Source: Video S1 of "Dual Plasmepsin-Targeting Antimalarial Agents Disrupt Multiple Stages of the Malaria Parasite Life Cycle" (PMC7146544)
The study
The authors test new antimalarial compounds from an aspartic protease inhibitor library, including WM4 and WM382, on several life-cycle stages of Plasmodium parasites.

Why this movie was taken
It is the vehicle (DMSO) control for live imaging of late blood-stage parasites. Synchronized P. falciparum 3D7 in human erythrocytes were grown to late schizonts, purified by magnet, and held with Compound 1, a reversible block used to align their timing. It was washed out with warm medium just before filming. Single panel, transmitted light (DIC), greyscale, no fluorescent marker, 63x oil objective. Stated capture rate is 1 frame per 0.5 s, with counts made over a 5 min window; the file has 435 frames, so the exact span is unsure. No clock or scale bar is visible in the frames shown.

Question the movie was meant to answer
What do mature schizont-infected erythrocytes do in the minutes after the block is washed out, in how many cells, and when?

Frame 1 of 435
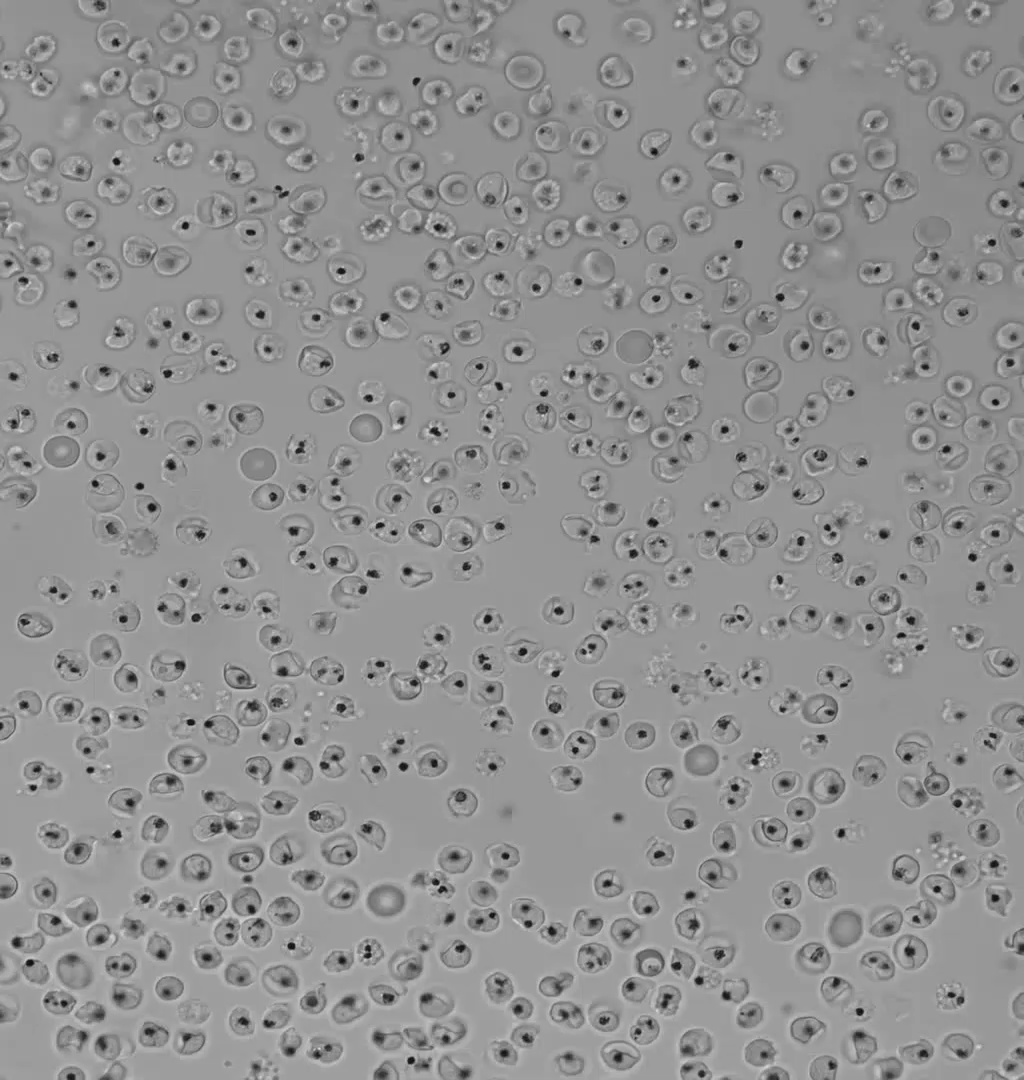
Each infected erythrocyte here houses a *P. falciparum* schizont, a parasite that has divided into many daughter merozoites inside a parasitophorous vacuole within the host cell. Its dense speck is haemozoin, the crystalline waste of haemoglobin digestion and the property that let the magnet enrich these cells. The few smooth, pigment-free discs are probably uninfected erythrocytes carried through.

Compound 1 is known from other work to inhibit the parasite's cGMP-dependent kinase, PKG. When PKG is active, it triggers release of the protease SUB1 into the vacuole; the vacuole membrane then breaks down, the erythrocyte membrane ruptures, and merozoites disperse to invade new cells. Washing out the drug should restart this sequence almost together across the population, giving the baseline against which an aspartic protease inhibitor can be judged.

At this first frame most schizonts are still enclosed by their host membrane, with pigment gathered into one or a few compact masses. Many host cells are angular or folded around the parasite, and some look lobed, as if merozoites press against the surface. A minority have already opened: granular clusters, probably merozoites, surround exposed pigment, and some haemozoin lies free. Those could have ruptured just after washout or been damaged during purification; one frame cannot distinguish them.

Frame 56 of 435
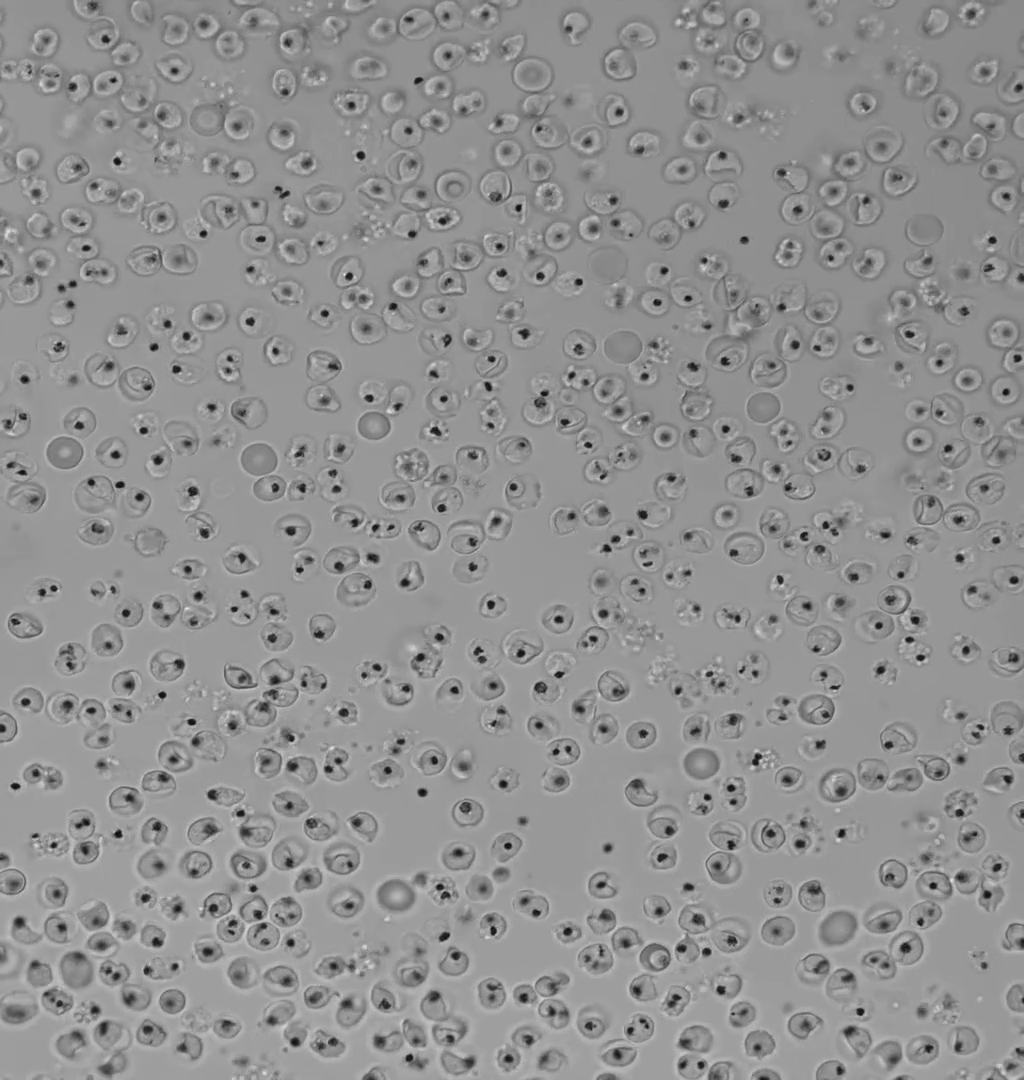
Egress is now under way, and individual schizonts are reaching the end point at different times. Near the bottom of the field, a schizont whose merozoites sat in a tight rosette around pigment held its shape briefly, then burst, leaving a loose scatter of bright merozoites. A second rosette, near mid-field, stayed compact for most of the interval before opening the same way, and several others are now spread granules. A rosette turns into a spray within one or two frames, about a second or less at the stated rate, which fits sudden failure of the enclosing membrane. Merozoites then remain clustered nearby.

The lobed cells noted earlier therefore look like a late pre-rupture state, although some rosettes persist unchanged. In other work, SUB1-activated SERA6 cuts spectrin and weakens the erythrocyte skeleton (PMC8167364); that probably underlies these bursts, but it is not visible here. Infected cells are also settling: several bright, blurred bodies sharpen over a few seconds into closed, pigmented cells, so not every new object is a local event. Most schizonts remain enclosed, so washout aligned them only loosely. Whether released merozoites invade cannot be judged yet.

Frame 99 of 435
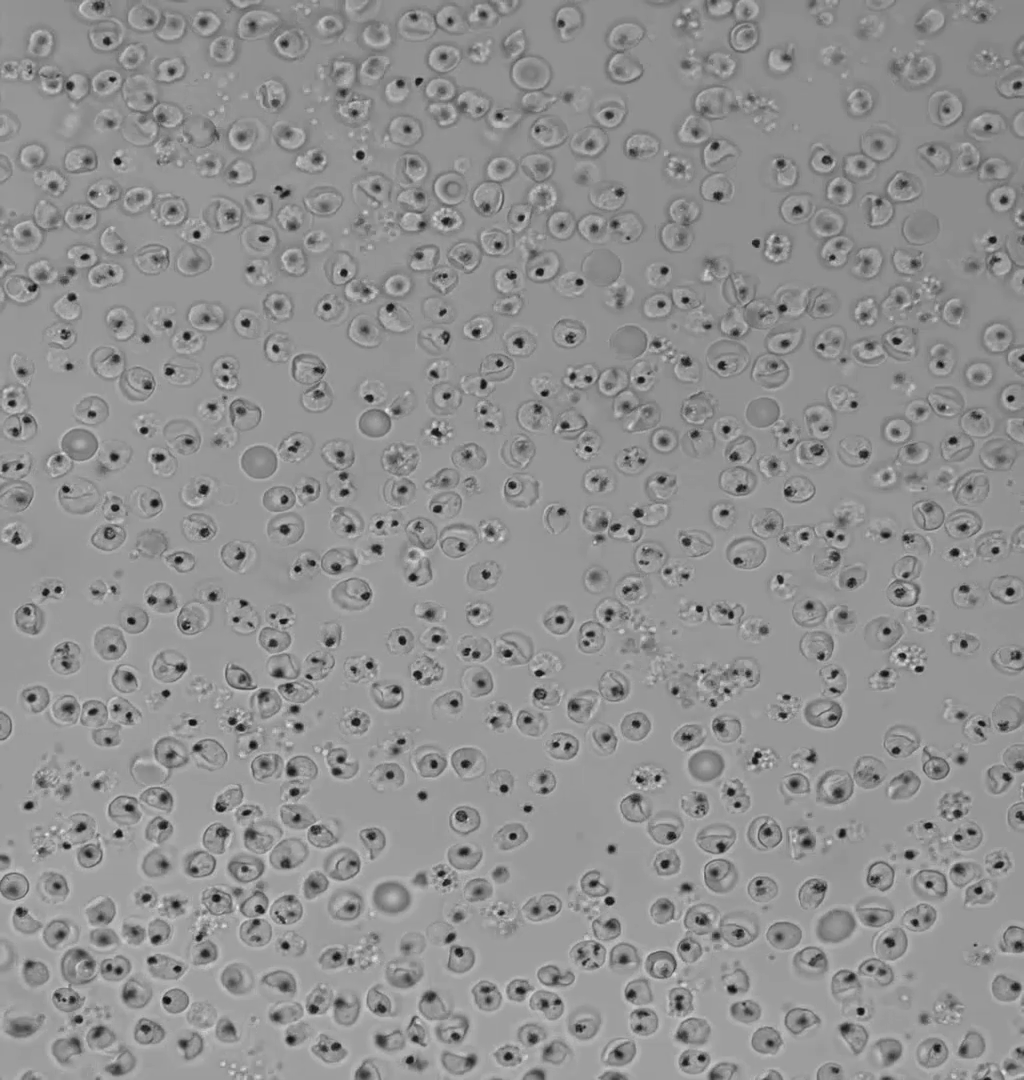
Egress continues as scattered, independent events: each schizont ruptures on its own schedule while most cells around it stay closed. Toward the bottom of the field, one parasite in a tightly packed group burst and spilled bright merozoites against its neighbours, which stayed intact, so rupture does not evidently spread by contact. A schizont near a smooth, pigment-free erythrocyte also loosened into granules early in the interval, while the rosette beside that erythrocyte held its shape throughout. The rosette therefore seems to precede release in some cells without setting a fixed countdown.

In other work, the vacuole membrane breaks first, then the erythrocyte membrane becomes leaky and collapses around separated merozoites before it tears. The rosettes probably represent that stage, but DIC does not resolve these membranes.

Several released clusters remain near their pigment, probably because the merozoites adhere to each other or to membrane remnants. No invasion is evident, and uninfected target cells are scarce.

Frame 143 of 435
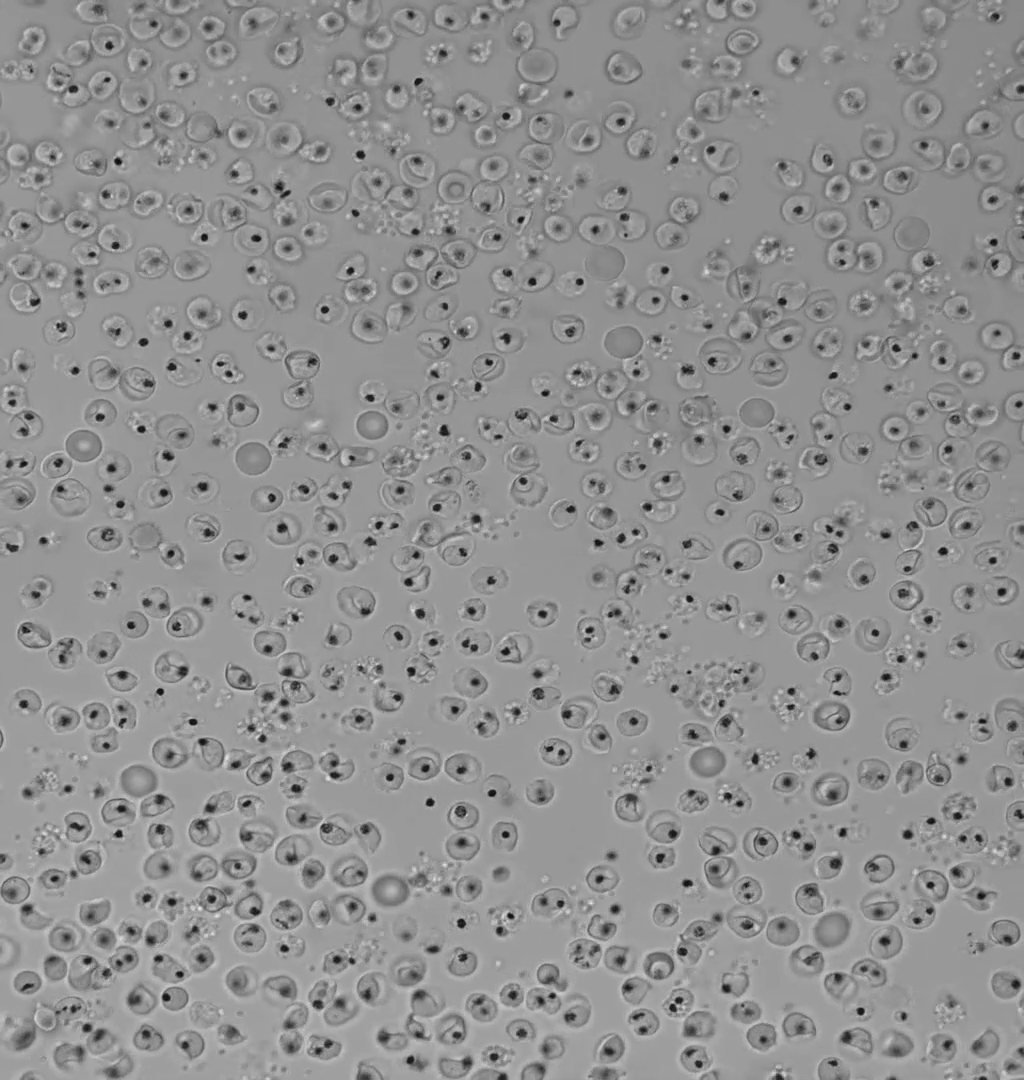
Rupture continues at staggered times, and fresh rosettes are forming as earlier ones open, so schizonts are still entering the final stage. Two rosettes that lay beside smooth, pigment-free erythrocytes in the lower half have opened into loose merozoites. One had spilled its granules within the first few frames; farther left, a schizont with two pigment masses broke up only midway through the interval. Near the top, some previously compact cells now show separated merozoites around pigment, and most of the population remains closed.

The merozoites freed early gave a small invasion test: they stayed clustered alongside a smooth erythrocyte for roughly 18 seconds at the stated rate. In other work, attaching merozoites visibly indent the erythrocyte within seconds. This one stayed round, with no clear wrapping or entry, so productive contact probably did not occur, although nearby merozoites may lie at a different depth. Release and invasion are separate steps, and only release is evident.

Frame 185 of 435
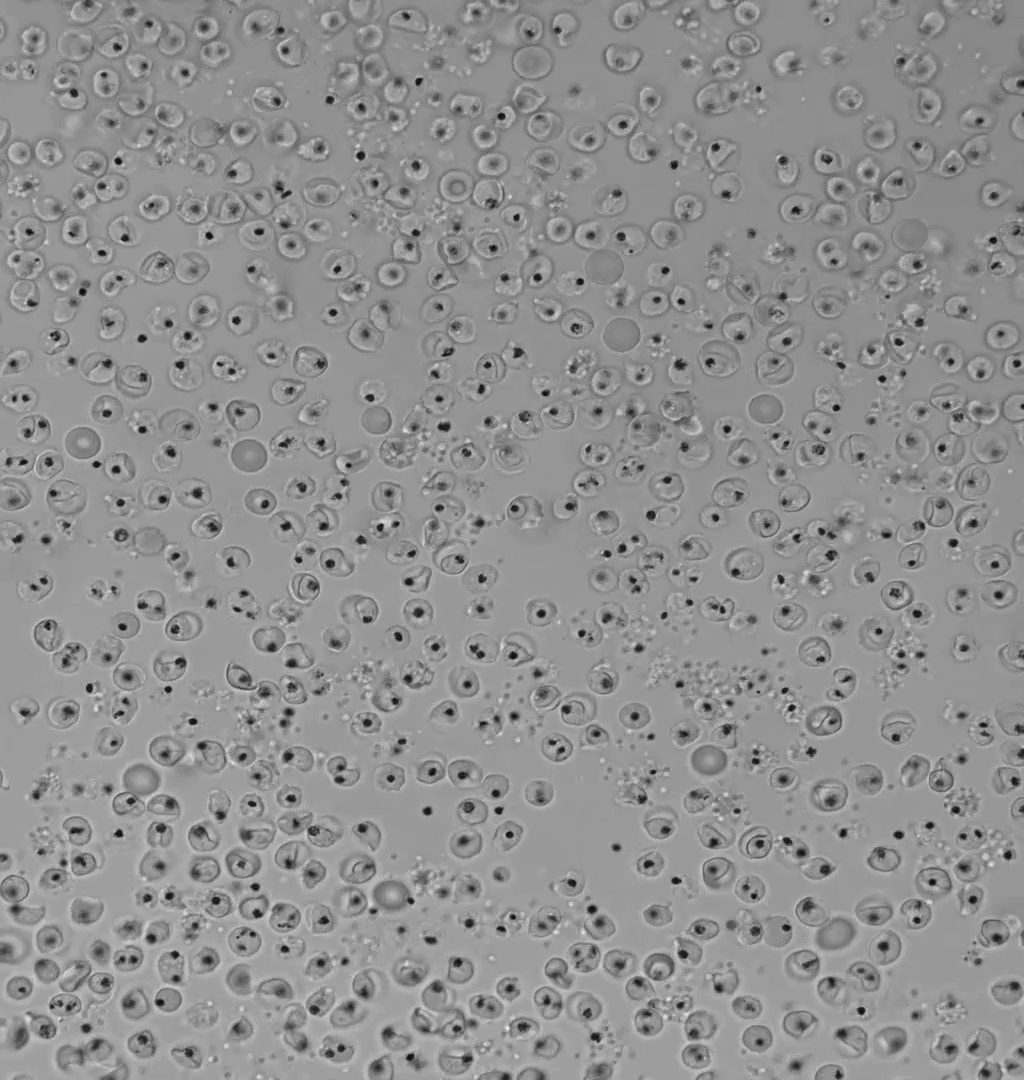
Egress goes on at a scattered, steady pace, and the merozoites already released now spread farther from one another. Below mid-field, two compact rosettes present at the start have given way to loose granules around exposed pigment, consistent with their host membranes having failed. To their right, a dense patch of merozoites and several haemozoin cores loosened over the interval into separate granules. That spreading is slower than the bursts themselves, so adhesion between merozoites or to membrane remnants probably gives way gradually; local flow or drift could also contribute.

Most schizonts remain closed about 92 seconds into the film at the stated rate, and at least one long-lived rosette above mid-field still has not opened. This spread of readiness probably reflects differences in maturity that the PKG block did not erase.

Two smooth erythrocytes with merozoite clusters close by stayed pigment-free, with no clear wrapping or entry, over another 21 seconds or so. Invasion is therefore still not evident.

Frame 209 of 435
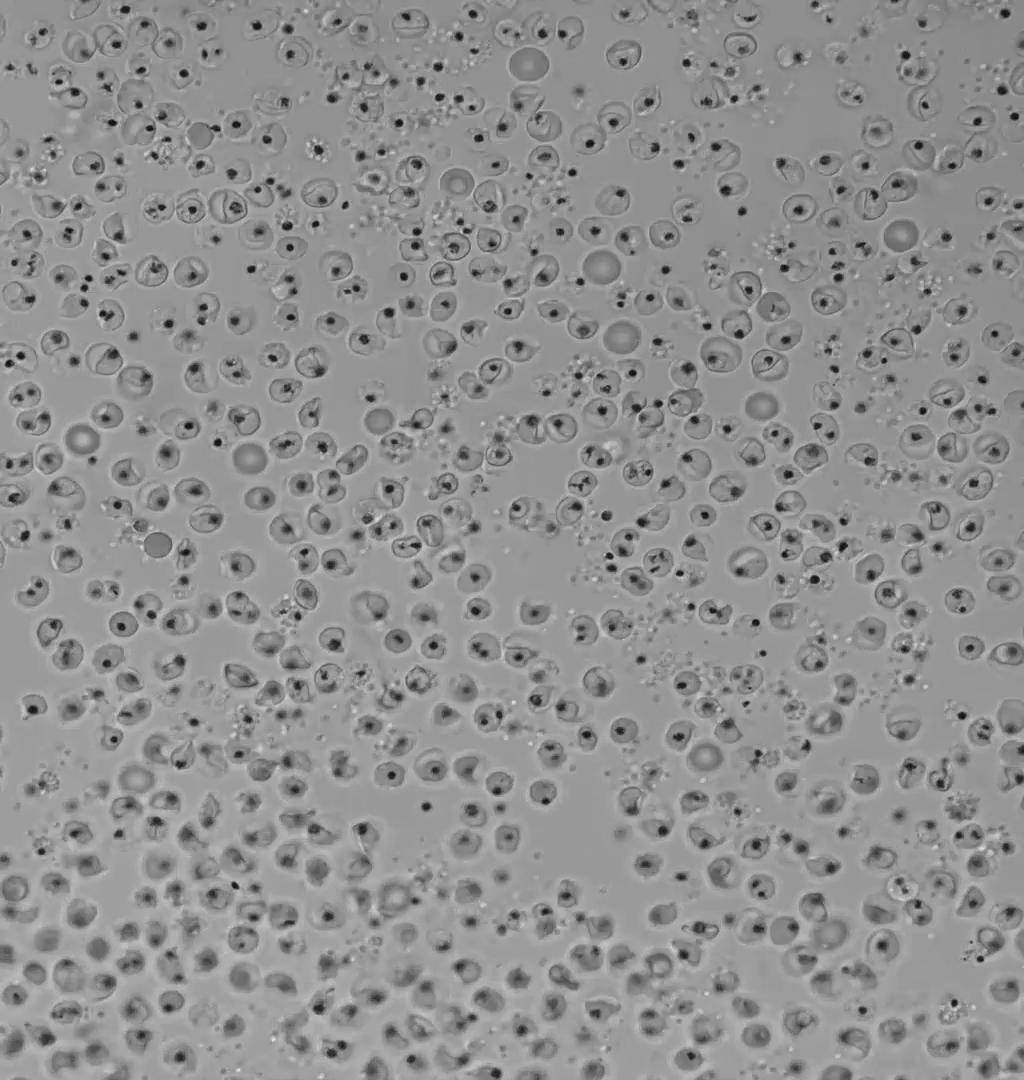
Individual schizonts are still rupturing abruptly while their neighbours stay closed. Below mid-field, a compact schizont stayed enclosed for roughly half the interval, then became a loose spray of merozoites within about four frames, or 2 seconds at the stated rate. Another cluster of merozoites appeared almost at once beside a schizont that remained shut, and a nearby lobed rosette persisted. These contrasts again fit an internal egress programme, with PKG and the proteases downstream probably reaching threshold at different times in each parasite.

The focal plane shifts just before the current frame, so the extra granules and free haemozoin now visible in the upper field cannot be counted as new egress, nor can the blurred cells in the lower field be read as changing. The sharper upper field reveals many dispersed merozoites, suggesting that earlier notes may have underestimated release there. The smooth erythrocytes still show no clear merozoite entry.

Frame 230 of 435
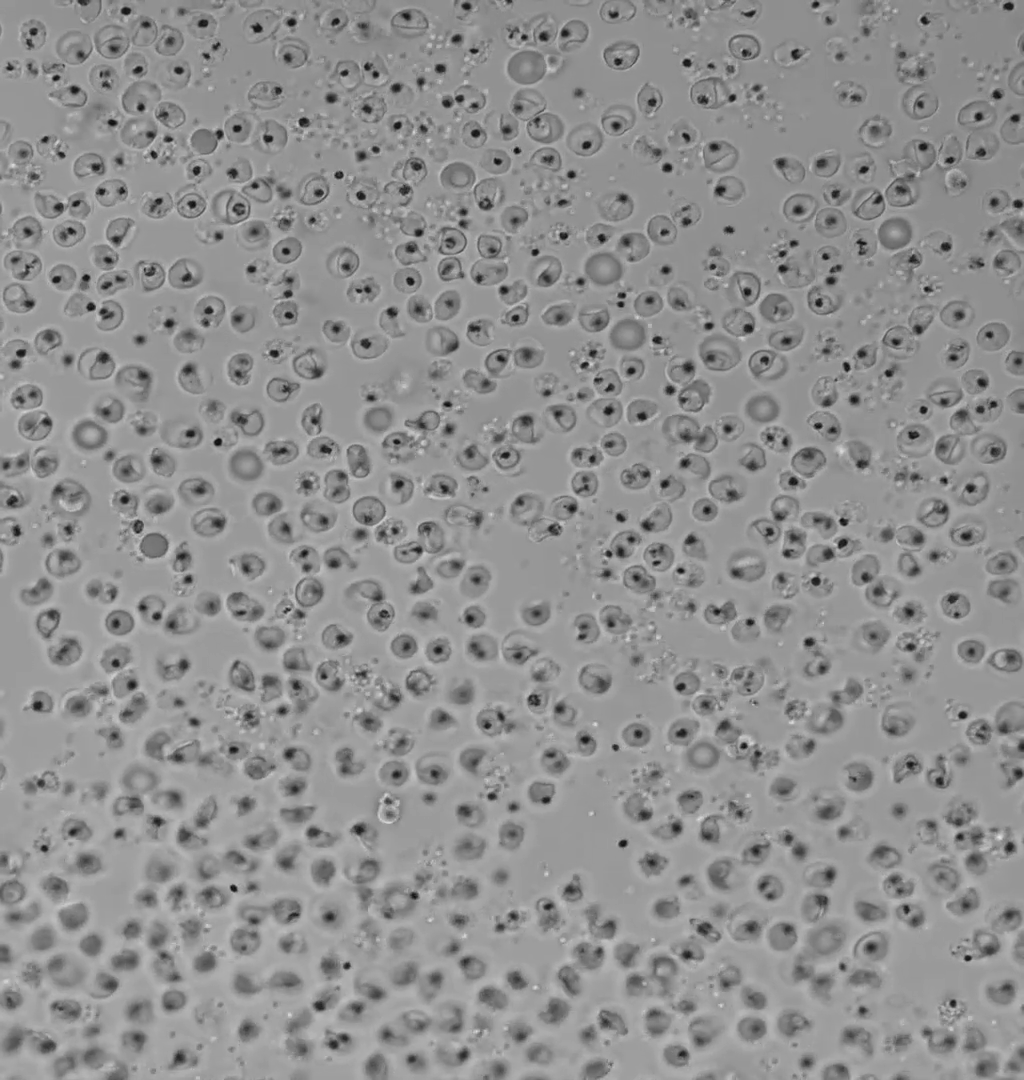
Egress continues one parasite at a time, with a clear example below mid-field. A schizont there kept its outline and single haemozoin mass for about the first 2 seconds, then became a flower of separate merozoites within roughly three frames. The merozoites loosened around their pigment but stayed beside it for the remaining 7 seconds, while adjacent schizonts remained closed. Rapid opening followed by slow dispersal fits sudden membrane failure, after which the merozoites probably stay held by adhesion or membrane remnants. To the upper left, another cell shows merozoites spread around pigment by the end.

Some arrivals are not egress: bright, blurred shapes sharpen into intact, pigmented cells near mid-field, so infected cells are probably still settling from the medium. Settling adds schizonts to the field, and sudden "appearances" noted earlier should be counted as rupture only when the parent cell was visible beforehand. Merozoite entry into smooth erythrocytes is still not evident.

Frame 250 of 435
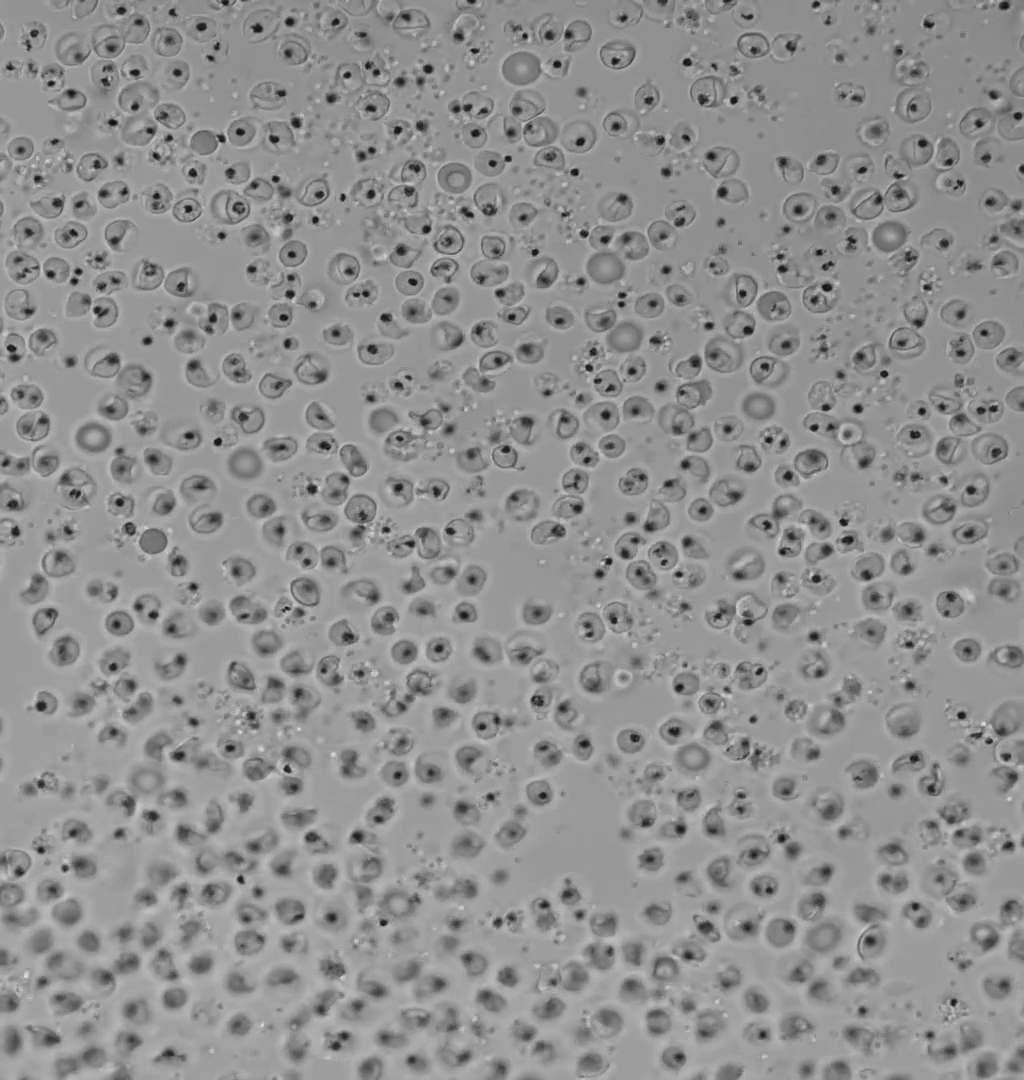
Egress continues at its earlier scattered pace over these 10 seconds or so, and rosettes formed earlier now give way. To the left of centre, near mid-field, a rosette with two haemozoin masses holds for about the first 5 seconds, then its merozoites separate within about two frames and the pigment masses move apart. Near the right margin, below mid-field, another pigmented rosette breaks up just as fast, and a blurred granular cluster in the lower left sprays bright merozoites. Merozoites freed earlier also drift apart more gradually, as in the large cluster left of centre below mid-field. Several rosettes to the right of centre stay compact throughout, so this stage can last far longer than the rupture itself.

Infected cells are still settling: a bright, blurred body in the lower left resolves over about 5 seconds into a pigmented cell beside an open gap. Close to it, another bright spot darkens into a compact granule, probably free haemozoin sinking into focus. Loose pigment can therefore come from parasites that ruptured elsewhere, so it cannot be counted as local egress. Most schizonts remain enclosed, and no merozoite visibly enters a smooth erythrocyte.

